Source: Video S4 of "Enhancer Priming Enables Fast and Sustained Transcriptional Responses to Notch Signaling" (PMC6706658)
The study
The authors use MS2-MCP to watch nascent transcription in single nuclei of living embryos and ask how enhancers read Notch activity, supplied as its intracellular domain (NICD).

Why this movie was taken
The embryo carries an MS2 reporter driven by the mesectoderm enhancer of sim with the peve promoter, plus eve2-NICD, which supplies extra NICD in a stripe orthogonal to the mesectoderm. MCP-GFP (gray left, green right) marks transcription sites as nuclear puncta, brighter with more nascent transcripts; His2Av-RFP (blue, right) marks nuclei. Main panels are maximum projections of 29 planes 1 μm apart, 0.36 μm/pixel, stated 15 s/frame. The strip along the top is unexplained, possibly a side view. Anterior left, imaged from the ventral side. Labels give nuclear cycle (nc13, nc14); the clock (h:mm:ss) runs from -0:15:00 to 1:06:45, with zero apparently the start of nc14.

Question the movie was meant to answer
When NICD is supplied in the eve2 domain, where and when is the sim reporter transcribed, and how does each nucleus's signal behave over time?

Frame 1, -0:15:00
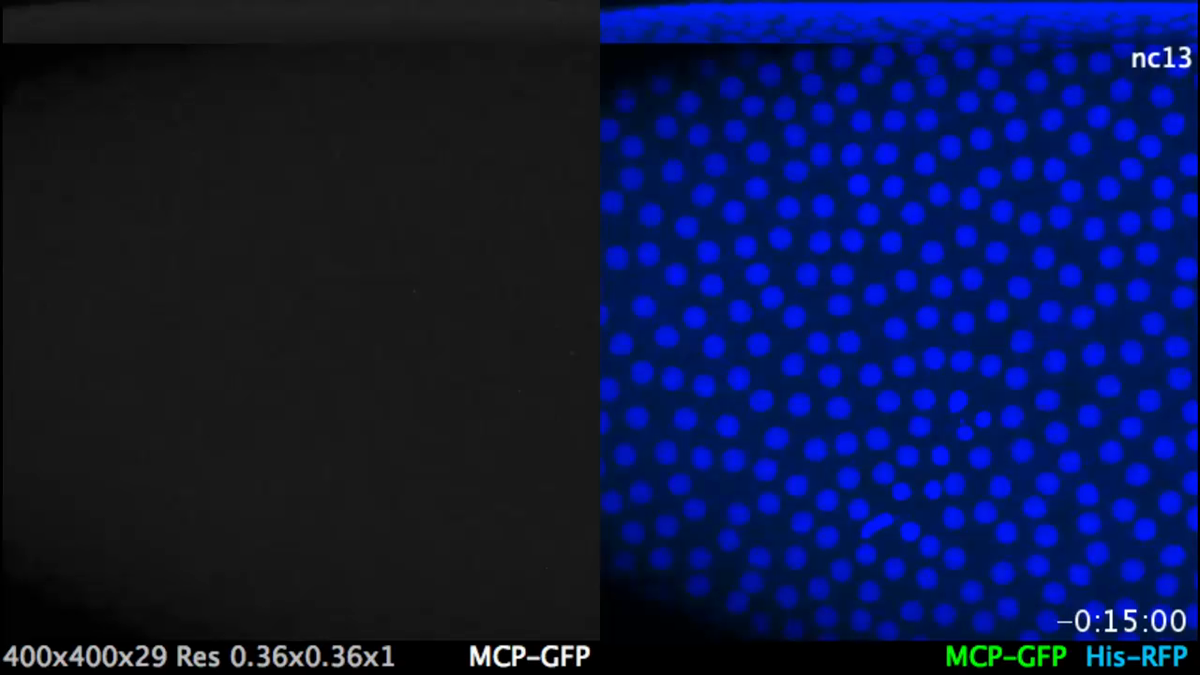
This is a syncytial *Drosophila* blastoderm, whose nuclei share one cytoplasm beneath the ventral surface. Known work gives the normal logic of *sim*: Dorsal and Twist act on its enhancer ventrally, Snail represses it in the mesoderm, and Notch activates it in a single row of mesectoderm cells flanking each side. There, cleaved NICD enters the nucleus and joins Su(H) and Mastermind on the enhancer, turning Su(H) from repressor to activator. The eve2-NICD transgene bypasses ligand signalling in a stripe crossing that row, testing whether NICD alone sets where, when and how strongly each nucleus transcribes. MCP-GFP binds MS2 loops in nascent RNA, so an active reporter locus would appear as a nuclear spot.

At present the embryo is in nc13, and the reporter is almost silent: MCP-GFP is diffuse apart from one or two faint specks, at least one of them in a nucleus. His2Av-RFP shows mostly round, well-separated nuclei, so they are in interphase, before the final syncytial division. A few posterior nuclei are small, compact or misshapen, and one is elongated; these probably come from faulty earlier divisions and may later be dropped from the cortex. The near-silence fits NICD not yet having accumulated, or the enhancer not yet being competent; this frame cannot separate them.

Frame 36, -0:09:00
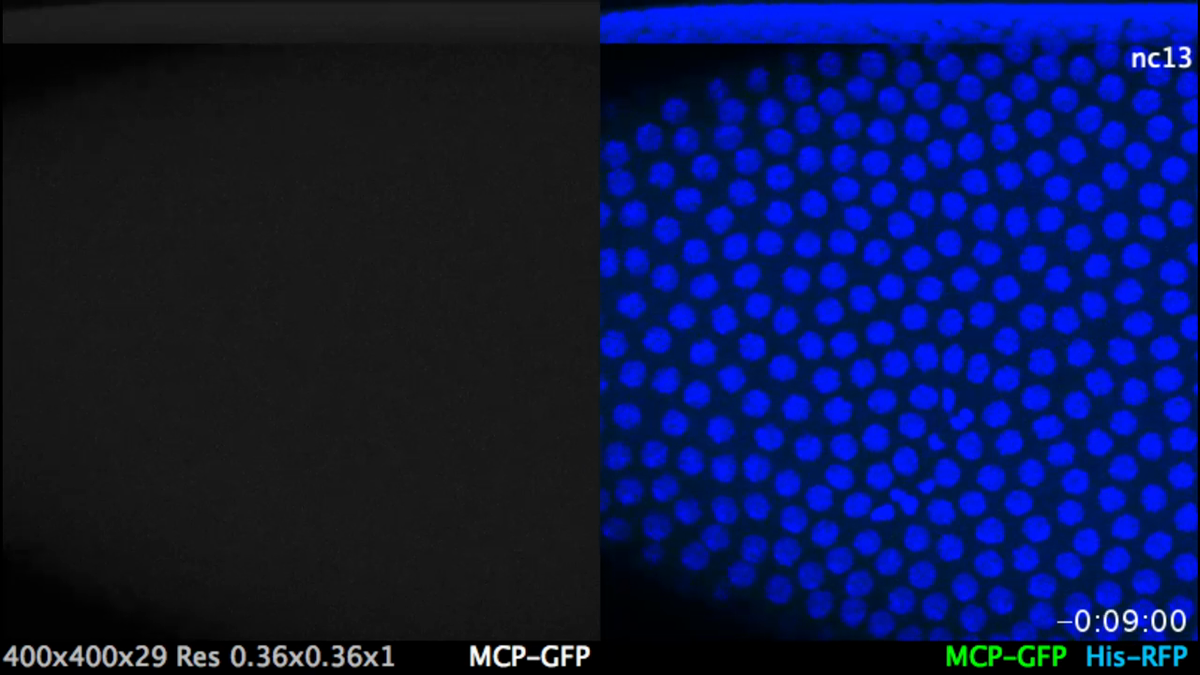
The *sim* reporter has fired briefly in scattered nuclei during nc13 interphase and then fallen silent. From -15:00 to about -11:00, some ten nuclei each carry an MCP-GFP punctum for roughly one to two and a half minutes, with eight to ten visible at once near -13:00. They lie on His2Av-RFP nuclei all over the field, without a stripe or row, so neither the eve2 domain nor the mesectoderm accounts for them. Embryos without eve2-NICD in the same study also show scattered nc13 puncta, so extra NICD is not needed; leaky initiation before dorsoventral repression is established is one guess. By -9:00 none is left.

The nuclei meanwhile grow by about a third, with the biggest gain in the first few minutes. Known work attributes such growth to import of nuclear proteins and chromatin decondensation as DNA replicates. Their outlines are now less smooth and faintly dented, possibly the start of chromatin reorganisation before mitosis, but none has formed a metaphase plate.

The small posterior nuclei have not kept pace: they remain compact and have become more irregular and crowded, supporting the idea that they are damaged products of earlier divisions. They are still at the surface, so their loss is not yet shown.

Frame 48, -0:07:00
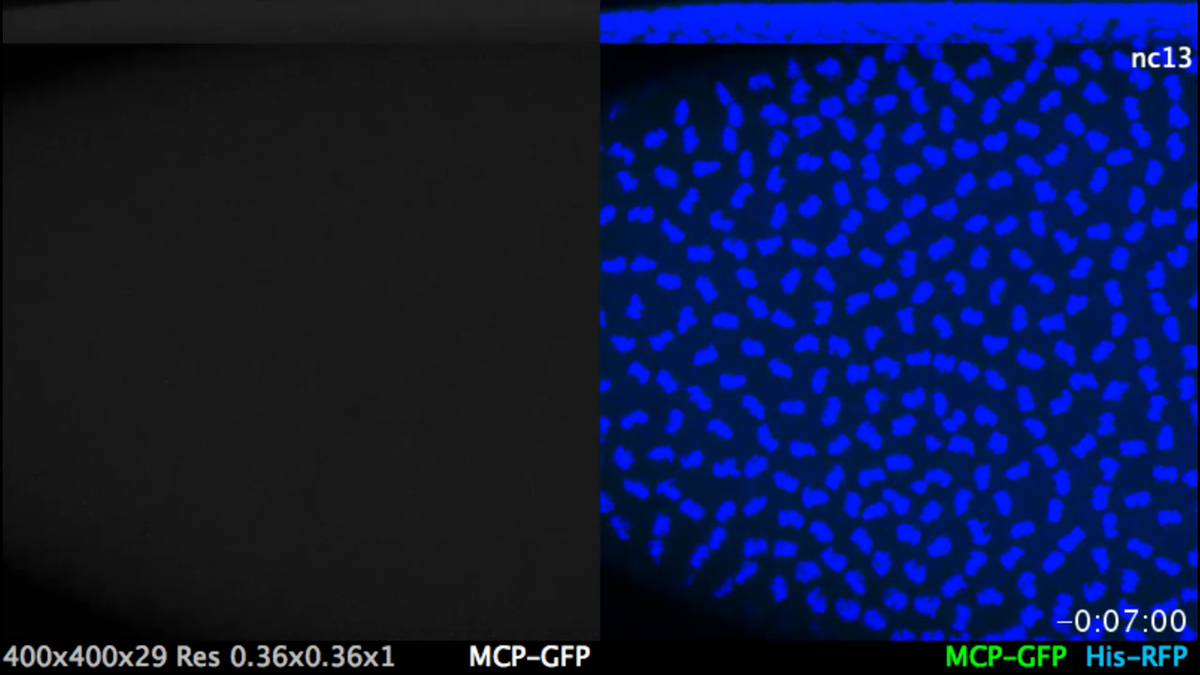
The nuclei have now entered the nc13 mitosis together. The dented outlines noted earlier deepened into lobed, condensing chromatin by about -8:00, which supports reading them as early mitotic reorganisation. Within another minute, His2Av-RFP chromatin had compacted into short bars across the field: metaphase plates seen edge-on, as expected when spindles lie parallel to the surface. Clear separation into daughter sets is not yet evident.

Entry was not simultaneous. Nuclei near the anterior end and at the posterior edge of the field formed plates first, while those between them lagged by some tens of seconds. Known work explains such ordering by waves of Cdk1 activity through the shared cytoplasm, probably also at work here. The abnormal posterior nuclei remain at the surface, though they are now hard to tell from normal plates.

MCP-GFP still shows no puncta. Mitosis normally shuts down transcription, so silence at this stage says nothing about NICD sufficiency.

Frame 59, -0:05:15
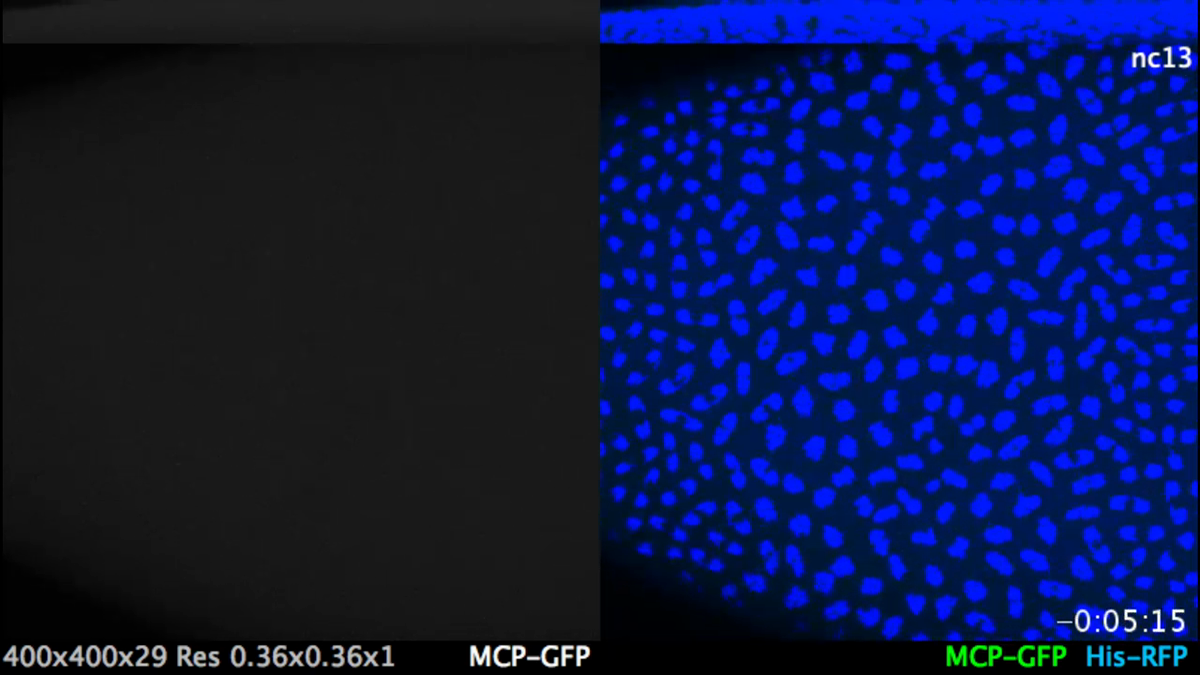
The syncytial nuclei have held at metaphase and then begun anaphase. From -7:00 to about -6:00, the His2Av-RFP plates changed little, as expected while chromosomes finish attaching to their spindles and sister chromatids remain joined. By -5:30 the nuclei nearest the anterior end had split into pairs of small chromatin masses, and others were separating at the posterior edge. By -5:15 division had spread inward from both sides. Between these fronts, plates have widened, some around a dark central gap, suggesting sisters just beginning to part.

Anaphase thus repeats the order of metaphase entry, strengthening the case for mitotic waves. Known work links this step to APC/C, which triggers securin and cyclin B destruction, releasing cohesin and lowering Cdk1 activity. The long pause and abrupt split fit such a switch.

The abnormal posterior nuclei cannot be followed reliably through the division. MCP-GFP still shows no *sim* puncta, as expected in mitosis.

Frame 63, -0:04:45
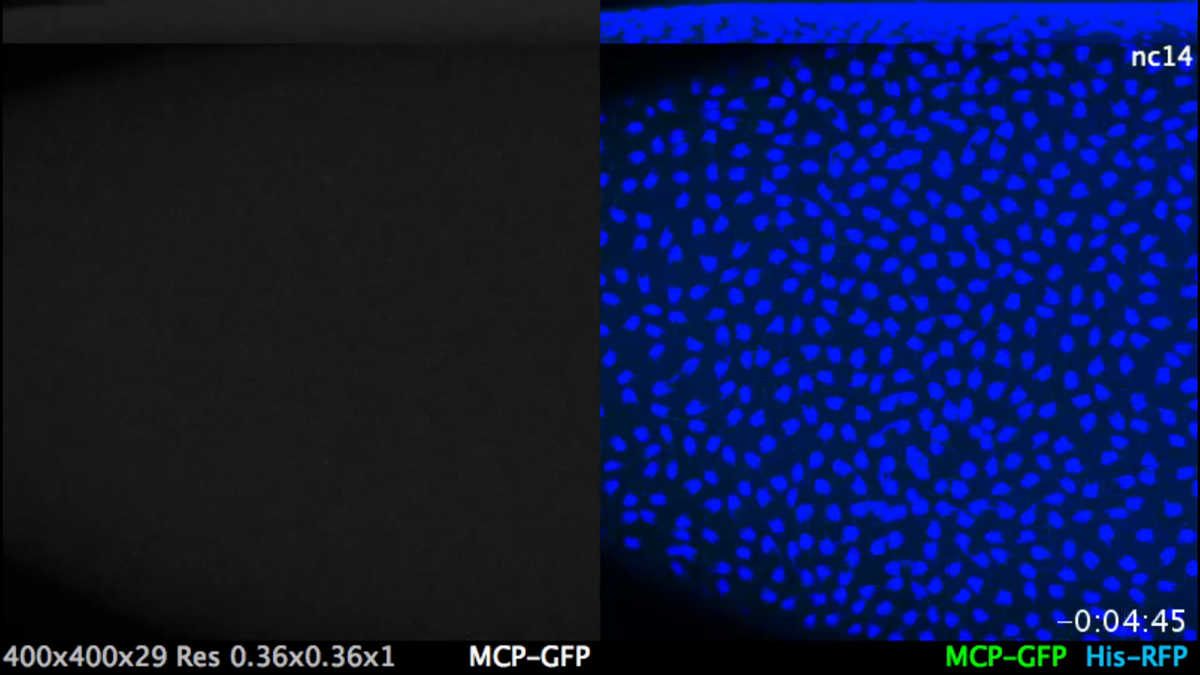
The syncytial nuclei have completed chromosome separation across nearly the whole field, ending the last synchronous division before cellularization. At -5:00 sisters had already parted near both ends while many central nuclei were still single or only stretched; by -4:45 the centre had caught up, and the His2Av-RFP masses are roughly twice as numerous, small and evenly dispersed. Chromosome movement on anaphase spindles, then spindle elongation, probably drove this spread, with neighbouring spindles kept apart by the cortical cytoskeleton.

A few central masses remain paired or clumped, and some carry pointed tails or thin links, probably trailing chromosome arms. Persistent links would instead suggest bridges from incomplete separation, so their resolution matters.

The nc14 label appears during anaphase, about five minutes before clock zero, so zero does not mark the labelled start of nc14. MCP-GFP shows no *sim* puncta, as expected while the daughters' chromatin is still condensed.

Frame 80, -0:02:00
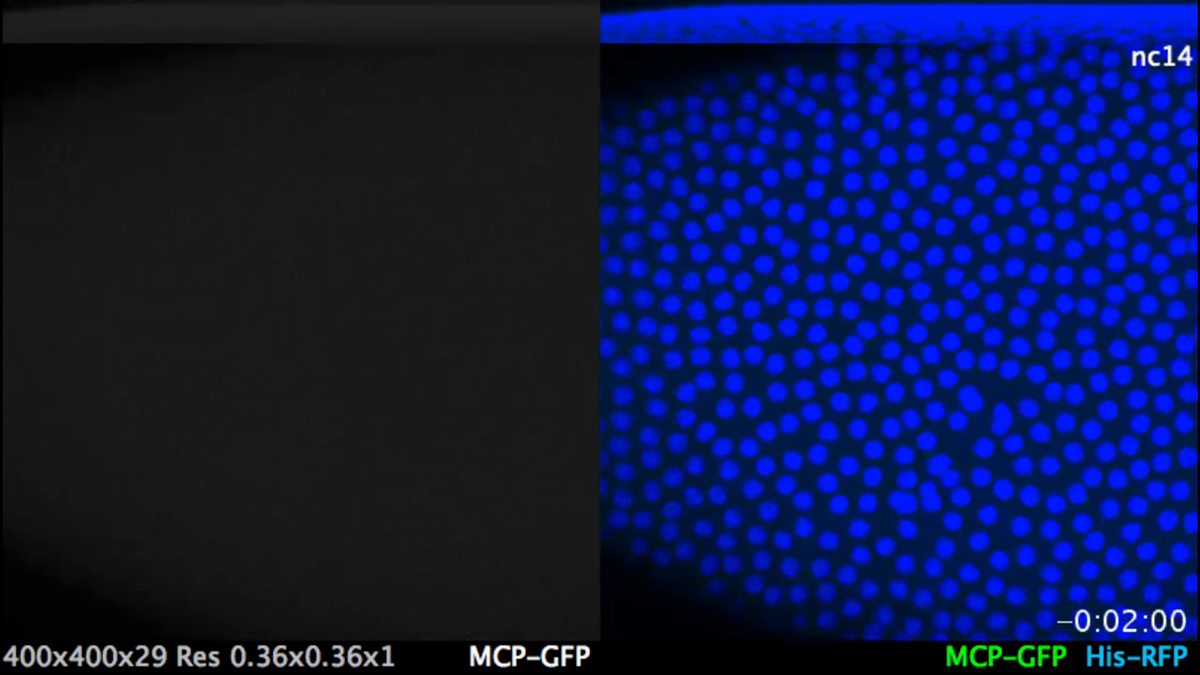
The syncytial nuclei have left mitosis and rebuilt as interphase nuclei of nc14. The small angular chromatin masses lost most of their tails by about -3:30, were rounded by -3:00 and kept swelling to -2:00. Nuclear envelopes probably re-formed early in this sequence, with protein import and chromatin decondensation driving growth, as in nc13. Across the posterior half, nuclei spread apart until about -3:30 and then drew closer again, consistent with the transient post-mitotic displacement and recoil known in blastoderms.

The thin links have mostly resolved, so those were probably trailing chromosome arms. A patch of posterior nuclei did not recover: several remain joined, lobed or clumped beside emptier cortex, supporting failed separation or nuclear collision there. They may descend from the abnormal nc13 nuclei, but lineage cannot be traced, and none has clearly left the surface.

MCP-GFP still shows no *sim* puncta. Newly formed nuclei need minutes to restart transcription and produce detectable MS2 RNA, so this silence does not yet test NICD.

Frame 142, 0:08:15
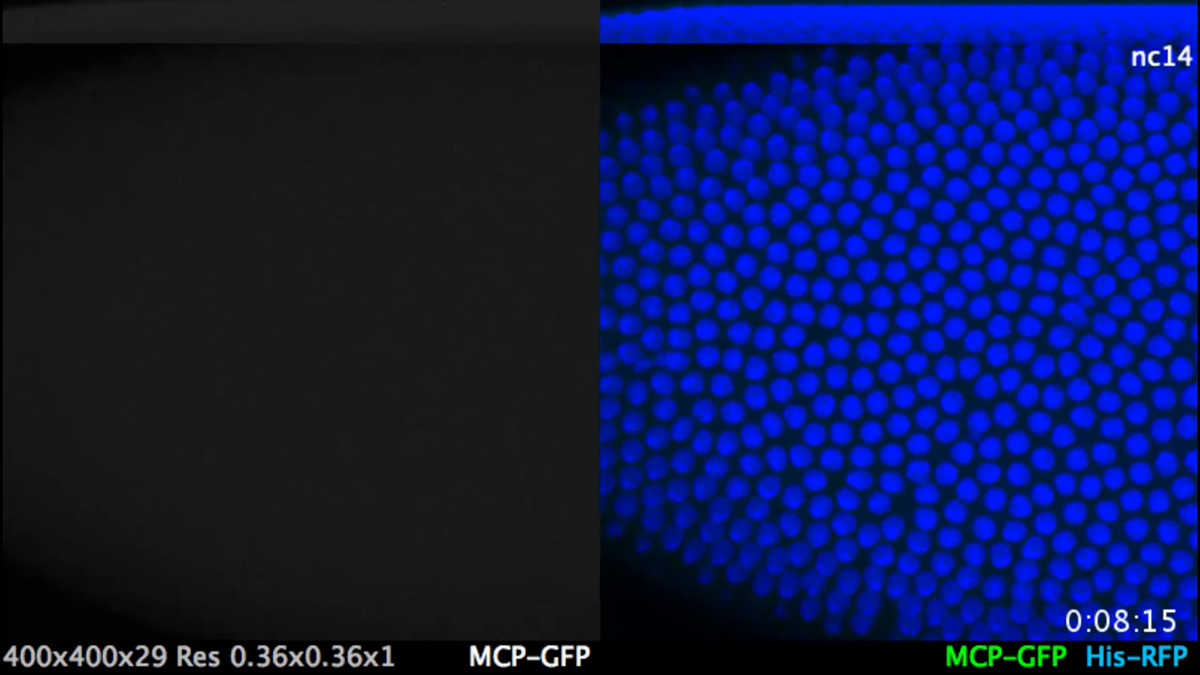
The nc14 nuclei have grown and settled into a regular, closely packed array, while the *sim* reporter stays silent. His2Av-RFP nuclei enlarged mainly up to about 3:15 and more slowly afterwards, consistent with continued protein import and chromatin decondensation. Toward the embryo's sides they now look oblong and overlapping; there, the curved surface may be showing nuclei obliquely as they begin the elongation known to accompany cellularization.

The damaged posterior patch has largely been resolved. Its clumped nuclei dimmed and became harder to distinguish from about -0:15 onward, while neighbours closed the empty cortex. This supports removal by nuclear fallout, in which defective nuclei sink into the yolk, although their descent is not resolved in this projection. A few faint nuclei remain.

MCP-GFP shows no convincing puncta some 13 minutes after anaphase. Many early reporters restart sooner, so post-mitotic recovery alone is now a weaker explanation. NICD may still be accumulating from the eve2 transgene, or the enhancer's other inputs may be limiting.

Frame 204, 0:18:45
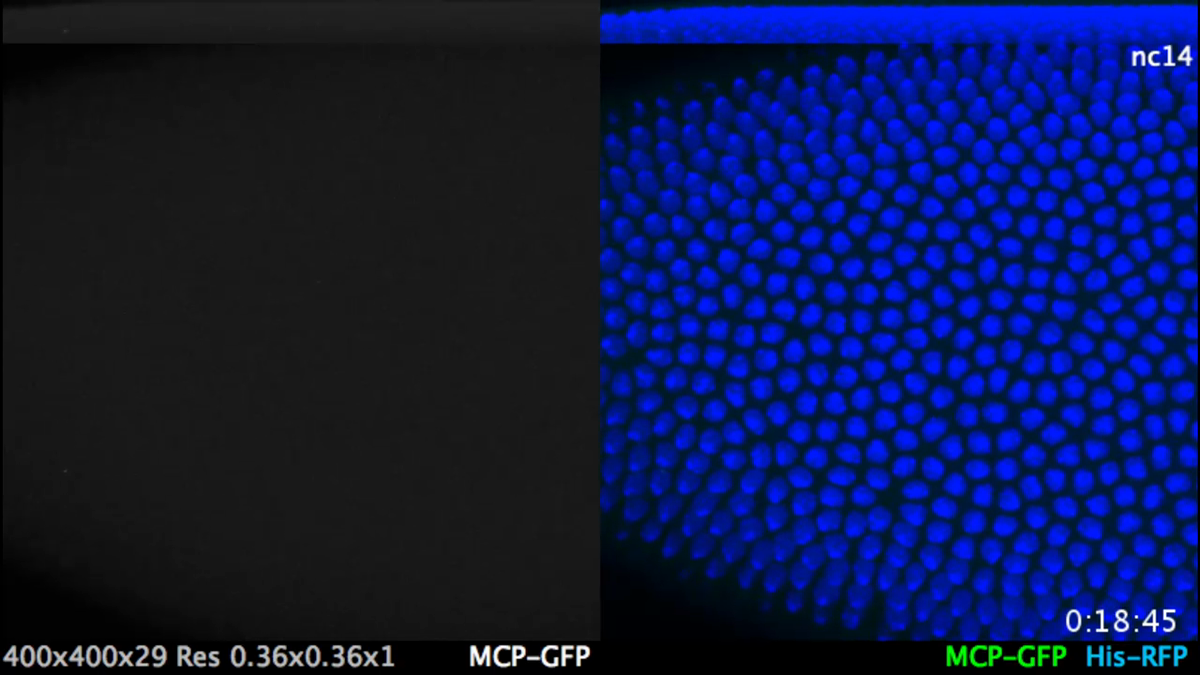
The nc14 nuclei are changing shape as the blastoderm probably cellularizes, and the *sim* reporter may be on the verge of activity. Across the central ventral surface, His2Av-RFP nuclei gradually became narrower and more angular, with wider gaps, while those along the curved flanks look more drawn out. This supports the elongation suggested earlier: in known blastoderms, microtubules lengthen nuclei perpendicular to the surface while membranes furrow between them. The membranes are not labelled here.

MCP-GFP remains almost entirely diffuse, but by 18:45 two faint specks have appeared, one near the anterior flank and one more central. The flank speck has been there since about 18:15 and has a counterpart at the same anteroposterior level in the upper strip, consistent with a side view, so it is a real object and probably an isolated initiation event. The central one has only just become visible and could still be noise. They do not yet trace an eve2 or mesectoderm pattern. Some 24 minutes after anaphase, slow recovery from mitosis is an unlikely explanation for the near-silence; NICD or the dorsoventral inputs are probably still limiting.

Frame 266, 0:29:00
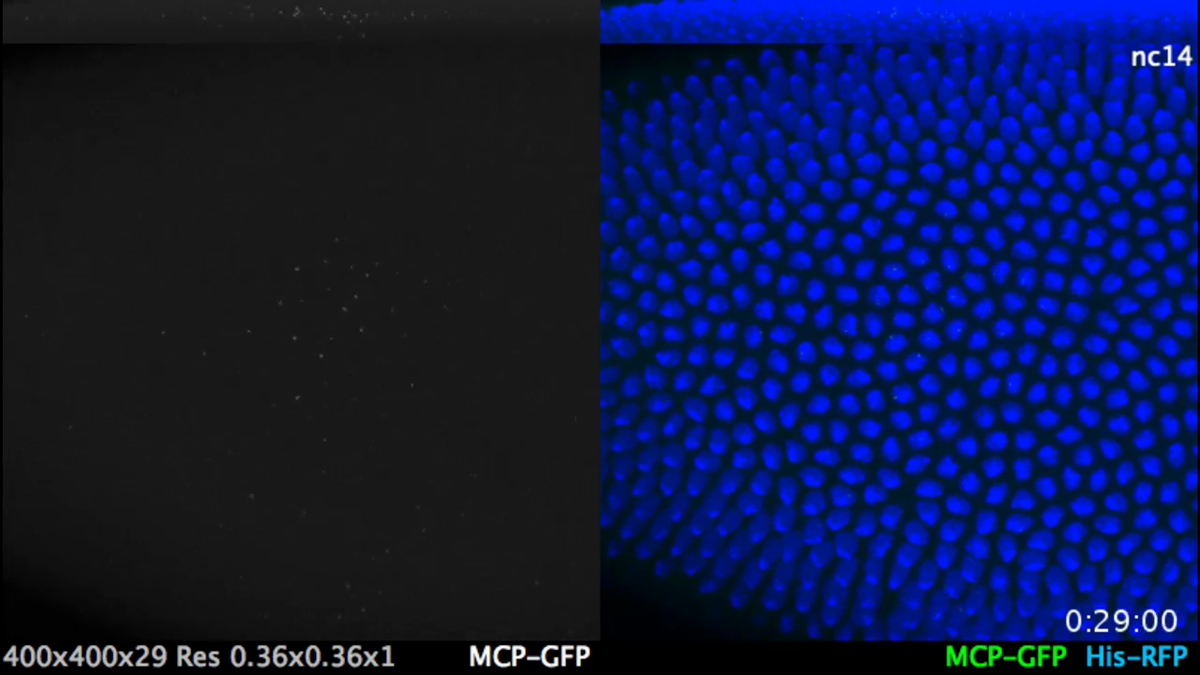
The *sim* reporter has switched on, with nuclei recruited one after another over about seven minutes. The two specks of 18:45 lasted some one and a half to two minutes, and the flank one reappeared in the same place near 23:00, so they were probably brief initiation events. The first lasting MCP-GFP punctum marks one central nucleus from about 21:45; roughly twenty nuclei are marked by 25:00 and about forty by 29:00. Most form a loose cluster roughly midway along the field's anteroposterior axis, with weaker, shorter-lived puncta at similar levels toward one flank, which fits an emerging eve2 band.

This start is early: in embryos without eve2-NICD from the same study, lasting puncta appear only at about 28 minutes. NICD has probably now accumulated enough to convert Su(H) on the enhancer; related work reports that ectopic NICD alone brings *sim* activity forward, so downstream factors are not what normally limits onset [PMC8543148]. Many neighbours inside the band remain silent, suggesting that first activation is probabilistic or that NICD or Dorsal, Twist and Snail inputs differ between nuclei. A few scattered puncta outside it may be early mesectoderm responses to endogenous Notch, but no continuous row exists yet.

Nuclei meanwhile keep narrowing and elongating, consistent with continuing cellularization.

